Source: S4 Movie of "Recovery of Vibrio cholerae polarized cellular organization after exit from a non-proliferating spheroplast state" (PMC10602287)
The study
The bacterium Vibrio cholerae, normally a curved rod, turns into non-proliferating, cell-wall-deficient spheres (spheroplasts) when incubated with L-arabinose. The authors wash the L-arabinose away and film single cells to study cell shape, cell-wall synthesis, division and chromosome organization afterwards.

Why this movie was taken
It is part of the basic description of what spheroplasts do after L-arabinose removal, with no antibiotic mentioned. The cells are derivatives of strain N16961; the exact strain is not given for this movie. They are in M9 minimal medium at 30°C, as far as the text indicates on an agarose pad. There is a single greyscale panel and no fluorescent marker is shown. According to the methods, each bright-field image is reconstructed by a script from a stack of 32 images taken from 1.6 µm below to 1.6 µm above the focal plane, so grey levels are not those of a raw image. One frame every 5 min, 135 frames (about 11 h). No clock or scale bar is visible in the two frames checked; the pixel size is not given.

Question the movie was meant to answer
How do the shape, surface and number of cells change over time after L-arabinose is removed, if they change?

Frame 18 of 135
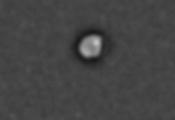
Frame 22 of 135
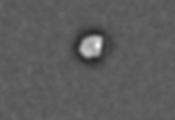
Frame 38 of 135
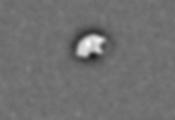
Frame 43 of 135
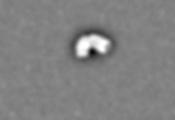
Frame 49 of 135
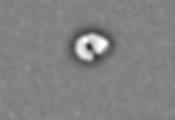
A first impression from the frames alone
The cytoplasm grows two lips around a rimmed pocket and closes over it before the cell elongates. Seen: the flank beside the crescent flattens between two corners (frames 12-27) and bends inward under a thin bridging rim (31-39). Its two lips then join (43-46), and clear rod-like elongation of the opposite arm follows. Established: in antibiotic-induced V. cholerae spheres the periplasm collects in one compartment that displaces the cytoplasm. Inference: recovery may require reuniting inner and outer membranes around this pocket. The lips start where the two membranes probably meet, so wall synthesis or inner-outer membrane tethering at that junction line could drive closure like a zipper. The order, pocket closure first and elongation second, suggests a geometric checkpoint but could be coincidence in one cell.

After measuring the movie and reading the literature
Recovering cholera cell fills its periplasmic pocket while reshaping
As one wall-less cholera bacterium recovers, its cell body bends around a pocket beside a faint crescent and fills it within about an hour, which looks like the periplasmic engulfment the paper already describes, and an arm begins to take shape before the pocket is gone.

When L-arabinose is washed away, a V. cholerae spheroplast must turn a ball with a lopsided periplasm back into rods. The first reader saw two lips close over a pocket and proposed that closure gates elongation. Untested in this cell, for lack of any marker, are the pocket's content and the force that fills it.

The pocket is real. Beside the faint right-hand crescent the flank flattens and bends in: its missing area rises from zero at frame 28 to about 18 px2 at frames 37-38 and is gone by frame 43, at four thresholds. Frames are not duplicated, and brightness drift was normalised.

The closing scene was misread. A second notch, below, appears at frames 30-31 and grows to 117 px2 at frame 46. What seemed to be lips joining at frames 43-46 is this second notch enlarging between two arms; they touch only near frames 48-50.

The order is softer than claimed. The lower-left arm starts to lengthen at about frame 36, with the pocket at its widest. But it lengthens faster as and after the pocket fills, and total area stays flat until about frame 39. Reshaping overlaps the pocket; net growth mostly follows.

What fills it? In 3 of 5 opened movies (S1, S2, S3) a similar pocket holds periplasmic mCherry, so periplasm is likely here, by inference. Darkness alone cannot show it.

An obligatory checkpoint is not supported: S8 grows out with no pocket and S5 with its excess still present (2 of 5), and 12.5% of the paper's 820 events recover outside the standard route. The usual sequence, engulfment then elongation, does hold in S1-S3 and is stated in the abstract. In the paper cefsulodin stops engulfment and later steps, A22 or mecillinam leaves engulfment but stops elongation, and PBP1a sits at the advancing edge. Tethering by Tol-Pal or Lpp is untested.

The source already reports this process, and Fig 1B is this very cell. One mismatch remains: the authors file it as failed engulfment while the crescent-side pocket disappears. No expelled vesicle was seen up to frame 90, which fits their label if the pocket was displaced rather than engulfed. One unmarked cell in a reconstructed plane cannot decide.

Verdict: a real, already described event; the checkpoint fails as a rule. Low interest.

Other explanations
1. Closure is a checkpoint for elongation. For: 3 of 3 engulfing sibling cells make clear arms after filling; here net area growth starts at about f39; cefsulodin blocks both steps; the abstract says elongation 'immediately followed' elimination. Against: 2 of 5 movies, and the paper's 6% failed and 6.5% no-excess cells of 820 events, produce rods without completed closure. As an obligatory rule 5%; as a usual, non-obligatory order likely and already published.
2. Inner-outer membrane tethering (Tol-Pal, Lpp) zips the lips. Untested here and in the paper. 10% as main driver.
3. The right pocket is outside medium, not periplasm. Darkness cannot decide (S2 red pocket minimum -1.18, S5 non-red notch -1.13). Against: outer rim, light grey level, position on the crescent. 10%. For the bottom notch it cannot be told.
4. The right pocket is displaced in z or squeezed along the cell rather than engulfed, so 'failed' is right. A single reconstructed plane cannot exclude it; the missing vesicle and the S5 red excess that persists at a tip fit it. 40%, compatible with periplasmic content.
5. Focus or reconstruction artefact. Against: smooth change over 12 frames at four thresholds, same form in marked movies. 2%.

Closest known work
PMC10602287 (source, opened): same cell and process; reports engulfment, order, drivers and exceptions. Differs: calls this cell failed and does not describe two notches. Left as new: only that label mismatch. PMC4401780 (opened, passages): antibiotic-induced V. cholerae spheres have periplasm condensed in one compartment that pushes the cytoplasm aside; same anatomy, the passages read do not describe pocket closure. The source's ref 49 (antibiotic-induced spheres recover similarly) is known only through the source text; searches 21, 25 and 36 did not find it. PMC7991099 (E. coli L-form reversion): hit, not opened.

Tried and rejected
Bright-field darkness to tell periplasm from medium: red and non-red notches both reach about -1.1. Long-axis and area of the largest object after f55: the mask fragments at f57-66 and saturates at f43-45. Reading f43-46 as pocket closure: the right pocket is already filled. Notch depth alone as proof of elongation: it mixes invagination with extension, so arm length and area were added, which weakened the claim from 'elongation overlaps' to 'reshaping overlaps'. Fig 1B star as the judge between notches: ambiguous. Vesicle search at stretched contrast: none seen, halo limits it.

